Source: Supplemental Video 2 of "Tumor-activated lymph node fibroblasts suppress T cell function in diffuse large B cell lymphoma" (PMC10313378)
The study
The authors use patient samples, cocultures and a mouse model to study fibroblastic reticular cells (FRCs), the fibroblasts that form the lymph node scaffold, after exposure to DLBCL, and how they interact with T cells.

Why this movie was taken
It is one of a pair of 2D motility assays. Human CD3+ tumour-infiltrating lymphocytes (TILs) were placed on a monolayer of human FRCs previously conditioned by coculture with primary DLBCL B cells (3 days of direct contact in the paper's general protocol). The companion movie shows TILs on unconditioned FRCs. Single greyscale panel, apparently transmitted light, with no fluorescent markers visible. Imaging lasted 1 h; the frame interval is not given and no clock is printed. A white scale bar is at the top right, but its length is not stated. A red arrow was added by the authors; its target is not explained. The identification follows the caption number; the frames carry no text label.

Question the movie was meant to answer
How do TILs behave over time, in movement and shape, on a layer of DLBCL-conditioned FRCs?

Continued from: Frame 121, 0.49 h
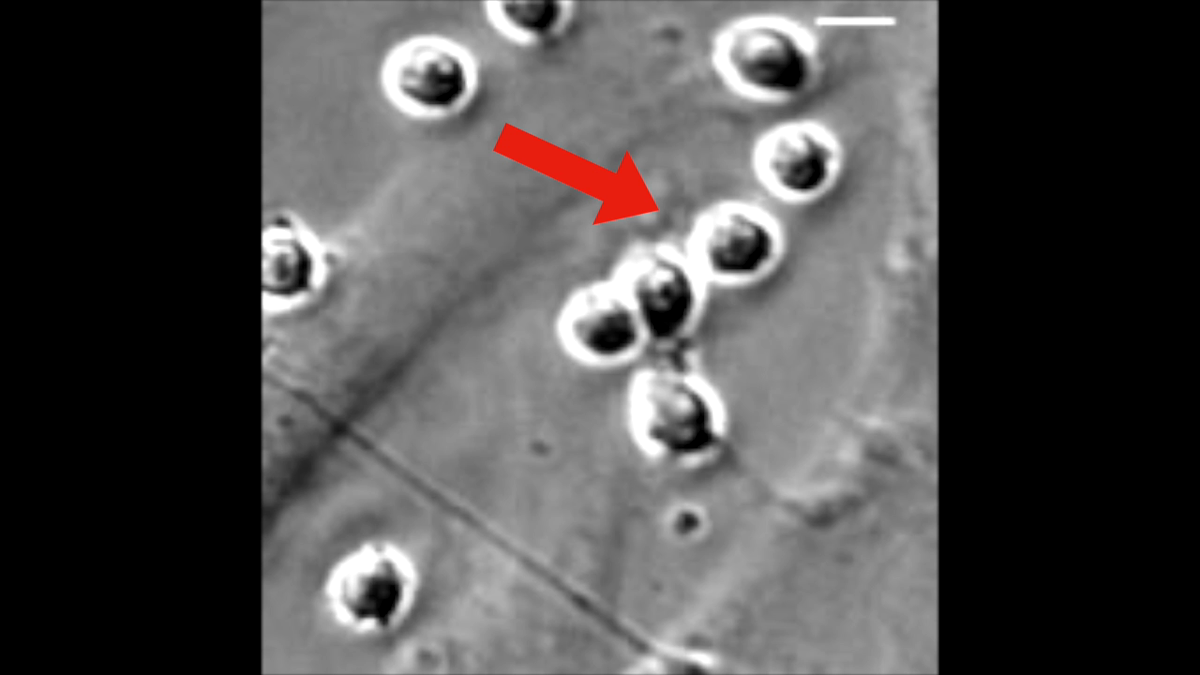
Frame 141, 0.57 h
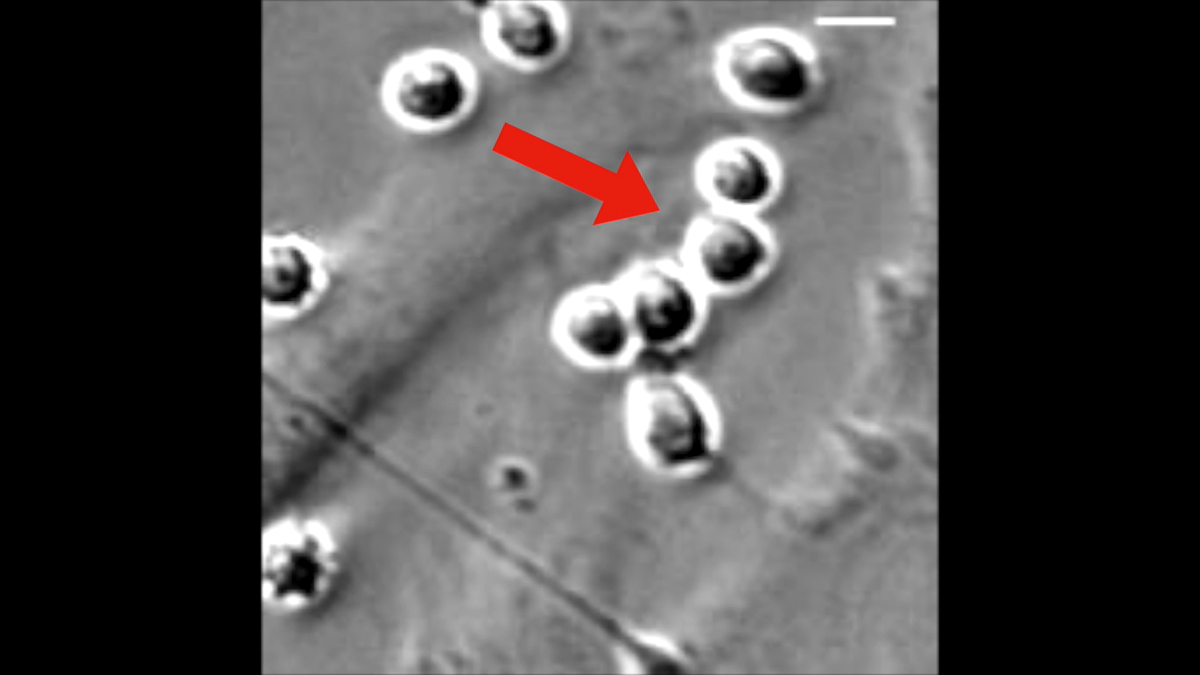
The clustered TILs gain another partner on the conditioned FRCs. The round lymphocyte closes on the cluster's upper cell, touches it, and in the last step swings around its margin by about half a cell width, so a line of touching cells now runs from it to the side cell. Moving while in contact suggests a weak or sliding adhesion; without a clear front, passive rolling is still possible.

The ruffled lymphocyte lengthens, moves nearly a cell width, then slows at the field edge with blunt projections around its outline. Elongation before travel favours crawling; the later blebs or ruffles probably compete rather than set one front. The drifting small body moves the same way, but its fastest phase comes later, so flow alone is unlikely.

The middle cell rounds up as its veil withdraws. Its bridge to the lower cell condenses into a short bar, and the lower cell keeps its process on the FRC. The previously arrowed and isolated cells barely move, so motility stays uneven.

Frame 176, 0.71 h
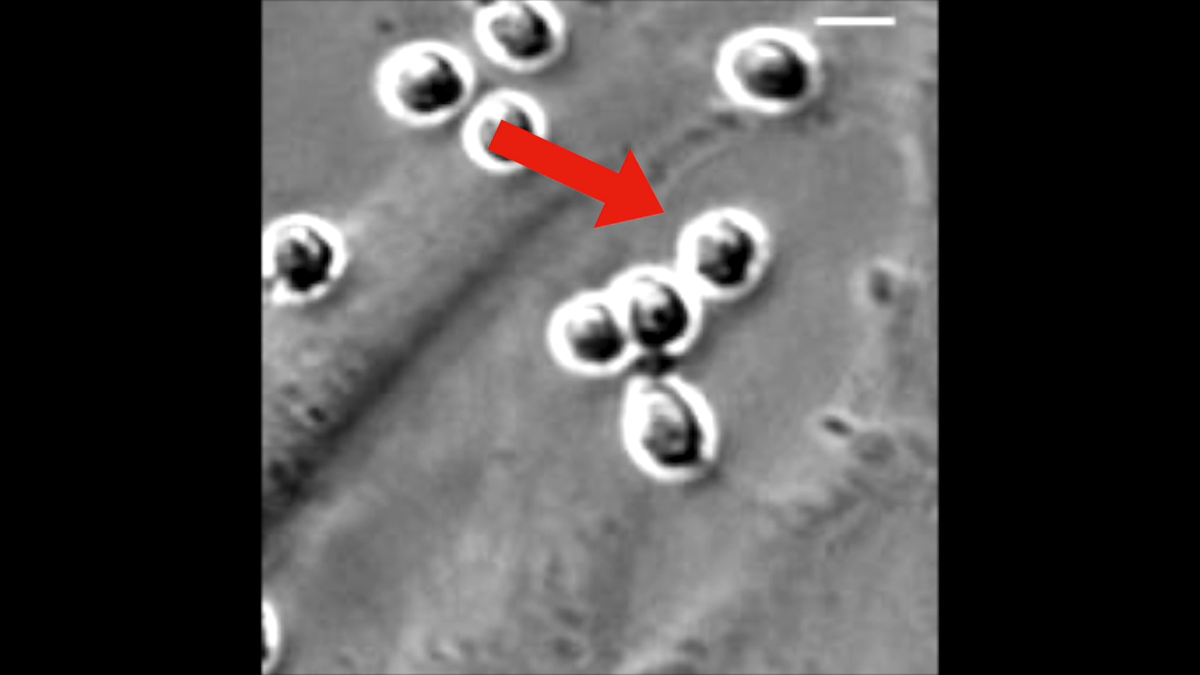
The newest partner leaves the cluster, so TIL contact on the conditioned FRCs can be brief. The round lymphocyte slides along the upper cell's margin, separates within three to four minutes and slows. It then covers nearly two cell widths in about two and a half minutes and stops close to the previously arrowed cell. It stays round with no lasting front, so weakly adherent crawling, rolling and drift all remain possible.

The original cluster barely changes: after its earlier constant reshaping, its members now look almost identical from minute to minute, so cortical activity as well as travel has become quiet. The dark bar still joins the middle and lower cells, but the lower cell's process on the FRC is now faint, perhaps retracting or out of focus. The isolated and previously arrowed cells stay put, the edge lymphocyte shifts inward about a fifth of a cell width, and the ruffled one backs almost out of view.

A straight thread and the refractile body at its end vanish within little more than a minute. This thread was therefore probably a taut process or loose fibre rather than a stable FRC border.

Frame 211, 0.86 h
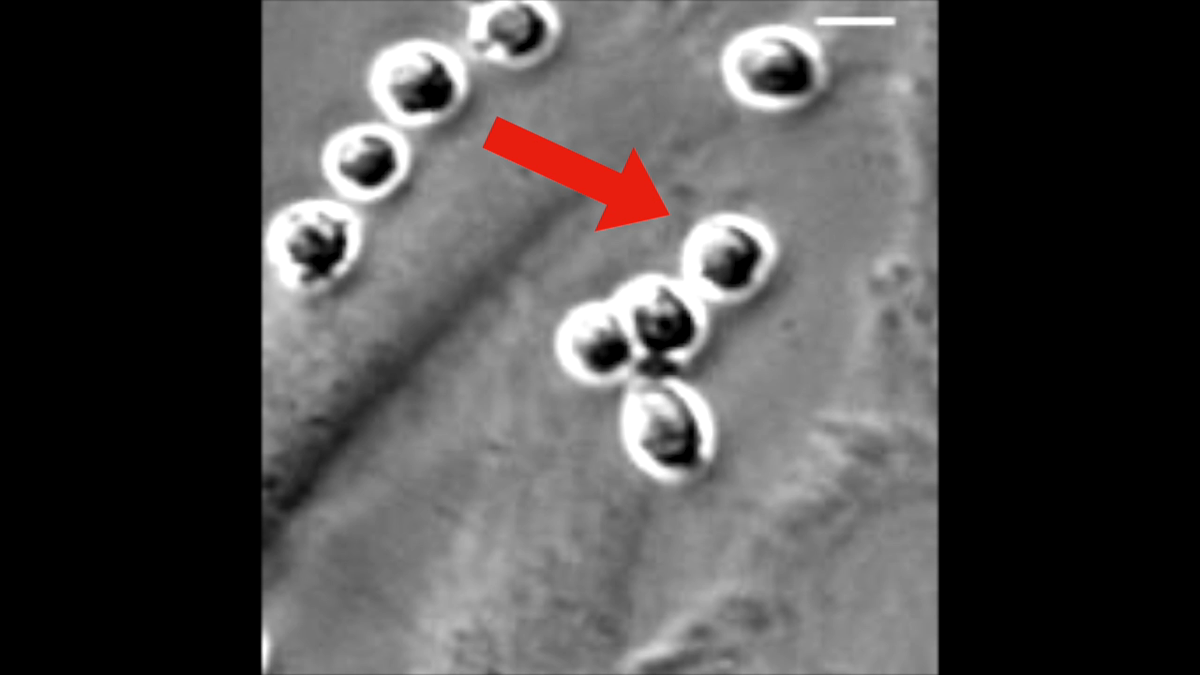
Contact on the conditioned FRCs again slows the round TIL without capturing it. It touches the previously arrowed cell, stays against its margin for roughly five minutes while sliding around it, then speeds up. By the end it has covered more than one and a half cell widths, a narrow gap has opened behind it, and it abuts the lymphocyte at the field edge. Its path bends around the cell it touches, which either a weakly adherent crawler or a cell rolled along by gentle flow could do; it elongates only briefly and forms no lasting front. Whether the new contact is adhesive is unknown.

The lymphocyte it reaches folds its surface and shifts inward by about a quarter of a cell width. The FRC sheet beneath it begins to slide the same way, so part of that shift is probably the substrate carrying the cell. Another lymphocyte puts out an irregular projection, probably a bleb or ruffle, with little travel.

The original cluster holds, its dark bar intact, which supports persistent coupling. The FRC texture under the rest of the field hardly moves, so the sliding belongs to that sheet rather than to drift of the whole field.

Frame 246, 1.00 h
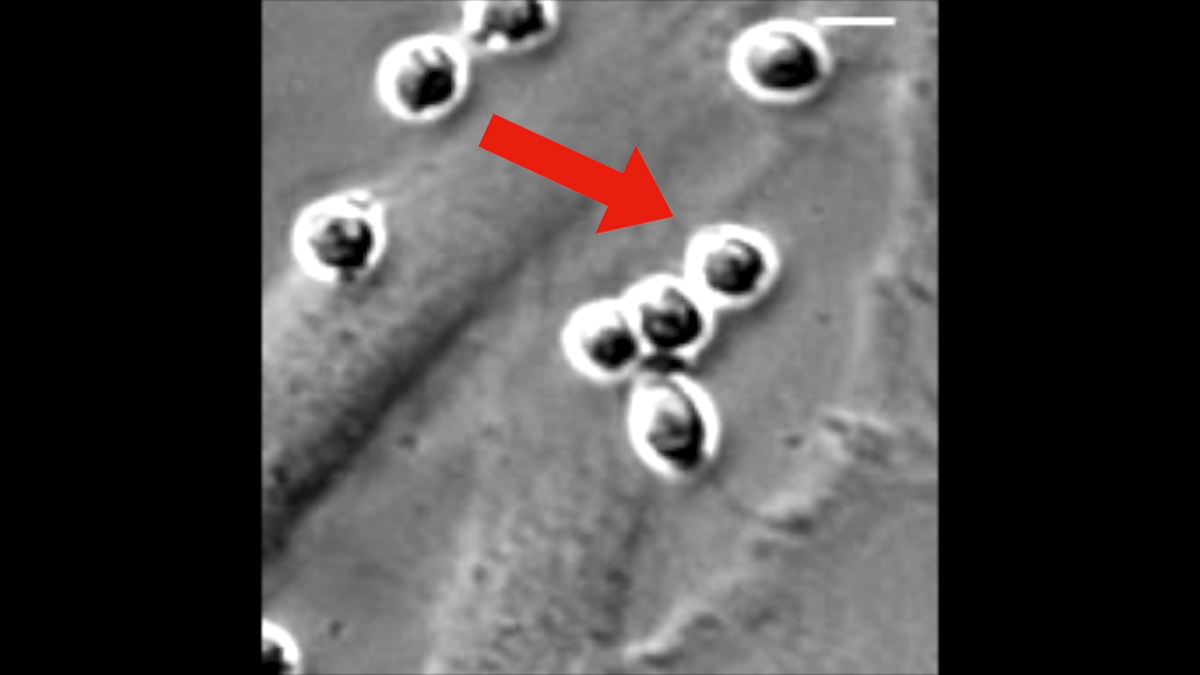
The hour on the conditioned FRCs ends with the same split: a stable TIL cluster beside cells that keep moving. The round TIL's contact was again brief. It slides off the lymphocyte at the field edge and leaves the field in roughly five minutes, still round, so weakly adherent crawling and rolling remain hard to tell apart.

The lymphocyte it left grows a ruffled corner as they separate and keeps it to the end. Over the last five minutes its body creeps inward, towards the corner's side, by about a quarter to a third of a cell width. The FRC sheet beneath slides the same way at least as far, while FRC texture elsewhere hardly moves. The cell is therefore probably being carried by a moving or contracting FRC, and its ruffle has not become clear travel over that surface.

The four-cell cluster stays joined by its dark bar, its upper cell pressing slightly closer, so cell-cell adhesion probably persists. The isolated and previously arrowed cells barely move. Another lymphocyte edges into view, possibly the ruffled one returning. This movie alone cannot show whether conditioning caused the stalling; that needs the unconditioned companion.

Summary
FRCs form the surface on which TILs crawl. A crawling TIL pushes out an actin-rich front, then contracts its rear, and it travels only if adhesion and polarity last long enough. On these conditioned FRCs, early TILs were mostly irregular and active. One probably left its partner and crossed three cell lengths within 0.04 h, perhaps helped by flow, and the edge lymphocyte crawled with a tapered tail at 0.12 and 0.24 h. The arrowed cell repeatedly polarised but took only one clear step, near 0.29 h. The clustered cells slid over one another, apparently changing places by 0.16 h, spread veils and opened into a chain by 0.16–0.29 h without dispersing.

Later the resident cells became rounder and quieter. By 0.57 h veils and most processes had withdrawn, and the cluster had settled into a four-cell arrangement that then looked almost identical from minute to minute until 1.00 h. One round TIL meanwhile joined it, left by 0.71 h, touched other cells briefly and exited. Motility therefore remained uneven while shape activity declined.

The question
The movie answers this partly. TILs on conditioned FRCs changed shape often at first but mostly travelled little, and several stayed clustered. Compare the processes, veils and teardrop shapes at 0.00, 0.12 and 0.29 h with the mainly rounded cells at 0.57 and 1.00 h: polarity declined in the resident cells, although the lower cluster cell stayed oval. Stalling was not universal, since an edge cell crawled early and a round TIL travelled late, perhaps by rolling. In the companion on unconditioned FRCs, several TILs are still tapered or irregular in the last ten minutes and the one followed by the arrow travels three to four cell widths, although other cells there also stay round and still. That contrast fits reduced polarity and travel after conditioning, but one field each, different crowding and few cells do not prove the cause; light damage or settling could also round cells.

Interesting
First, a dark bar between the middle and lower cluster cells condensed from a ruffled link and persisted from 0.57 to 1.00 h, the period when the cluster was most quiet. It could be a stable adhesive contact or a trapped membrane fragment (low confidence). Membrane dyes with actin and LFA-1 imaging, then LFA-1 or ICAM-1 blockade, would distinguish these.

Second, the farthest-travelling late TIL stayed round and left every contact within minutes. Its net travel, like that of the other cells crossing the field, was towards the side to which small debris also drifted, so flow may push weakly attached cells around adherent ones (moderate confidence in the behaviour, low in the cause). Testing would combine actin reporters, integrin blockade and inert beads to measure drift.

Third, the FRC layer changed: a straight thread visible through 0.57 h vanished in little more than a minute, a dark edge deepened until about 0.65 h, and from about 0.78 h the sheet near the field edge slid roughly half a cell width relative to the rest of the layer, probably carrying the edge lymphocyte. Focus could explain the dark edge but less easily this local sliding, so FRC movement or tension is plausible (moderate confidence in the sliding, low in the cause). Labelled FRC actin with z-stacks, traction measurements and myosin inhibition restricted to FRCs would test this.

